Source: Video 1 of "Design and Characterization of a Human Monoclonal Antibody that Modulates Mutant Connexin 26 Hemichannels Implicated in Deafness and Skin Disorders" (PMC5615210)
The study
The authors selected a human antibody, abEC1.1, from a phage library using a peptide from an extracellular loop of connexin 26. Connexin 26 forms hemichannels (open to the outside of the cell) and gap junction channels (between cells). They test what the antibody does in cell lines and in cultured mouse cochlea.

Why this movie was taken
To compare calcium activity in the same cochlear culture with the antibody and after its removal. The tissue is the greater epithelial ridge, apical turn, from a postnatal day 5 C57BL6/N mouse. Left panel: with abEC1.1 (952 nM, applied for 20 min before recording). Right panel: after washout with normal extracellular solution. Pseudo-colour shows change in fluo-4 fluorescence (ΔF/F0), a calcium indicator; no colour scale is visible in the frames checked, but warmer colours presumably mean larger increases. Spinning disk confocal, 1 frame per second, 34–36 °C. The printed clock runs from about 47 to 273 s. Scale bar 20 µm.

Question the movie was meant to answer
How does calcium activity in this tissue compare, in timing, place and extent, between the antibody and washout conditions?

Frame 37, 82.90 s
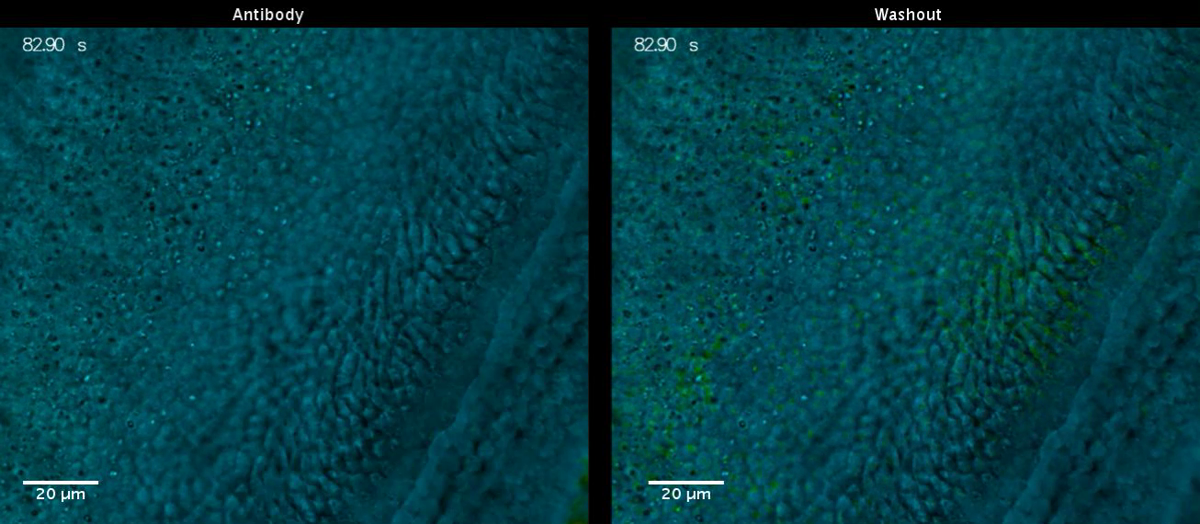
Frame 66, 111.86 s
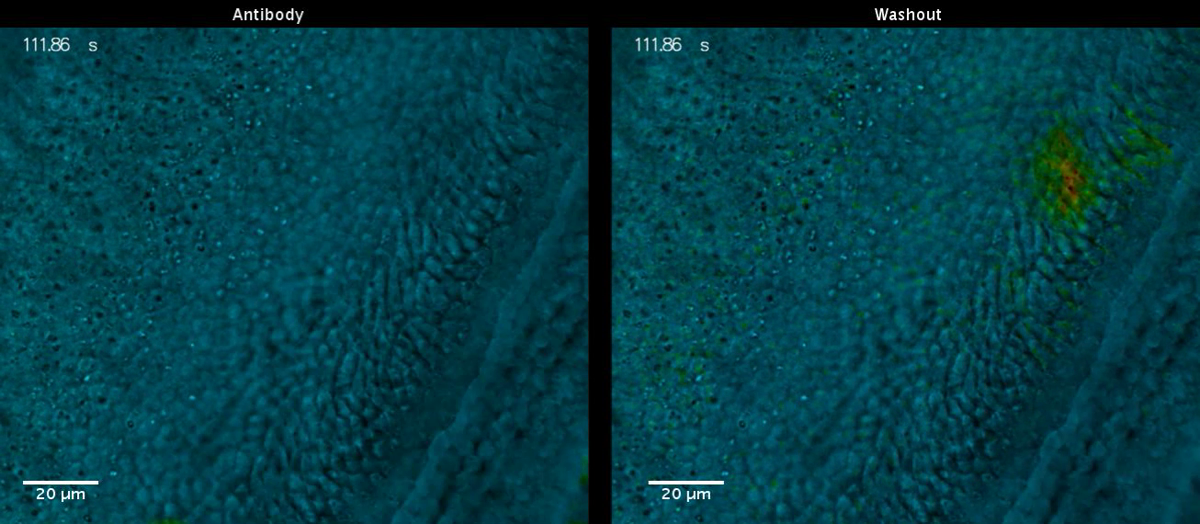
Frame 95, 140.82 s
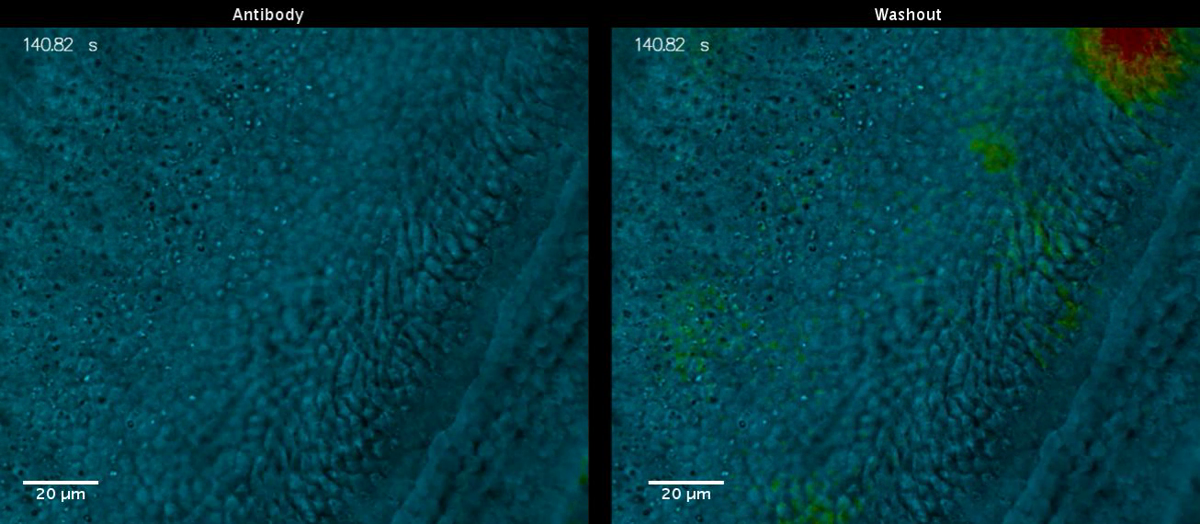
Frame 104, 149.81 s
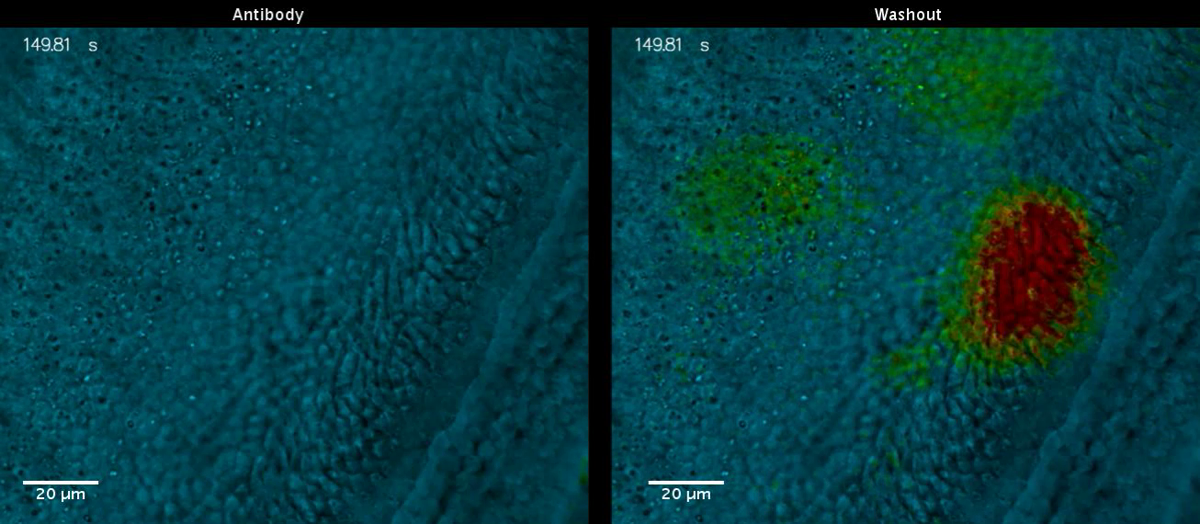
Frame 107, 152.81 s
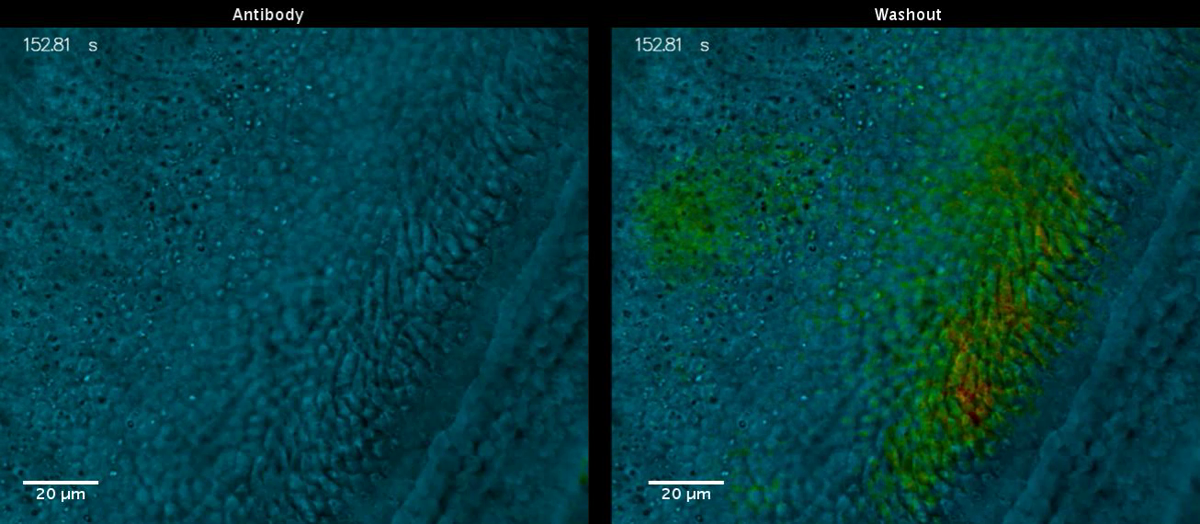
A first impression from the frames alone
A quiet island recurs in the same place, with active arcs bending around it. Seen: active cells curve around a quiet patch in nearly the same place at about 72, 92, 143, 228, 233, 254 and 261 s. Earlier notes explain single gaps as recovery behind a front. Recurrence over about 190 s suggests a lasting local property: a preferred origin that always recovers first, cells with longer refractoriness, or weaker ATP sensitivity. The patch is not simply unresponsive, since the responses near 177 s and about 225 s appear to cover it. A related possibility is that the front circulates around this core, because at 253-262 s the origin, arc and far focus were active in sequence and the origin fired again after about 5 s.

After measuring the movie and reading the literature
Calcium waves often stop at one patch
In one cultured mouse cochlea, 7 of 12 calcium waves that came close to the same patch of cells, about 12 µm across, failed to enter it, although its cells did respond to the other five.

The inner ridge of the newborn cochlea fires in calcium waves that spread between cells, driven by released ATP. The first reader saw, after antibody washout, a quiet island in a constant place, with active cells bending around it.

This is one field over less than four minutes, and no other movie of the paper records calcium, so replication and cause cannot be tested.

The island is there. Of 36 waves, 12 came within about 13 µm of a 12 µm patch just below the upper focus; five recruited it and seven did not. At three thresholds it was recruited by 36-42% of nearby waves, against a median of 73-77% for ridge windows equally far from the furrow edge. A search for quiet spots ringed by activity, without choosing a location, also pointed here; shifting the skip maps along the ridge gave such recurrence by chance in 0.2-2% of trials.

The seven listed times mix two things. Four (frames 26, 46, 181, 186) follow the patch's own response by two to eight seconds: cells that have recovered. Three (frames 97, 207-208, 215) are true skips, about 30 s or more after its last response. Frames 88 and 104-107 add more.

What lasts, within this recording, is low recruitment. Waves from below usually end 38-51 µm along the ridge, waves from above at 23-30 µm, and the patch sits at 31 µm. Allowing for wave size and distance, it was recruited 0.62 times as often as expected, with a wide interval of 0.25-0.91.

Several results count against a special patch. Five waves did enter, most of them large. Another place has as many skip episodes. At one threshold the patch ranks only eighth from the bottom in a hundred windows. It was chosen after looking. A plain gap between two foci therefore remains the main rival.

The more striking ideas fail here. A neighbour led in four of five responses, and the fifth began at its border, so it is not a preferred origin. It fired again after 16 and 25 s yet was skipped after longer rests, so long refractoriness is unlikely. Neither of two waves at 250-265 s closed a loop, though one frame per second is coarse. The patch has normal greyscale brightness and does respond, but a small depth difference is possible.

The paper's maximum projection shows the gap without comment; its other cochlear figures cannot be matched to this field. Zones and boundaries for calcium waves are known in rat cochlea and fly wing discs. What is left as new is a small, responsive, often-skipped patch in one mouse culture.

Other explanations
1. Chance or geometry (about 0.35): a gap midway between foci that only large or nearby waves cross. For: all 5 recruiting waves were at least 645 µm² and most were large; the bootstrap reaches 0.91; other skip-prone places exist. Against: the edge-matched comparison, recurrence p 0.002-0.02, and f206-209 (1260 µm², begun about 16 µm away), which reached the upper focus but not the core.
2. Recovery behind a front: explains 4 of the 7 listed times, not f97, f207-208, f214-215 or f104-107.
3. Longer refractoriness (about 0.05): enclosed skips came after about 23-42 frames, later than some re-firings.
4. Preferred origin that recovers first: not supported; a neighbour led in 4 of 5 core events and f64 began at its border. Its amplitude-matched half-width is somewhat short (2.6-2.7 against 3.2-3.3 frames), so slightly faster recovery remains possible.
5. Circulating front: 0 of 2 waves in f204-218 closed a loop; lateral sectors stayed at 0.043-0.048. Origins were about 20 µm apart. One frame per second limits this test.
6. Optical or display cause (about 0.1): brightness and texture match neighbours (44.3 against 42-44) and it reaches 0.11-0.13; partial depth difference not excluded.

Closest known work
Nearest in tissue: PMC13402436 (opened by keyword), rat cochlea; a calcium 'lightning' stripe parallel to the hair cells separates two zones with different wave frequency. Same: lasting functional boundary. Left as new: a small patch interrupting the ridge along its length, which nearby waves skip.
Nearest in behaviour: PMC5317010 (opened by keyword), fly wing disc; waves from several regions stop at boundaries, some before folds form, and enter through gaps. Differs: tissue and scale.
PMC6077211 (opened by keyword): mouse supporting-cell waves with different origins; no fixed quiet patch in passages read.
PMC11695946 (opened by keyword): in vivo waves, mean length 34 µm; no quiet patch in passages read.
PMC7015667, PMC8871368, PMC13237392 (opened by keyword): purinergic and TMEM16A mechanism; no recurring island in passages read.
PMC6312409, PMC6484507: abstract openings only, not opened.

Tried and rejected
Raw hue wrapped at saturated red and gave false zeros; corrected. First script failed on a missing module. Circulation by sector peak times: no closed loop. Short transients as the defining property: small difference only. Uniqueness of the island: rejected, since another place has as many skip episodes. 'Strong border wave always blocked': rejected, since f24 and f40, begun nearby, recruited it. Per-cell segmentation not attempted on compressed overlays; 3.2 µm blocks used.

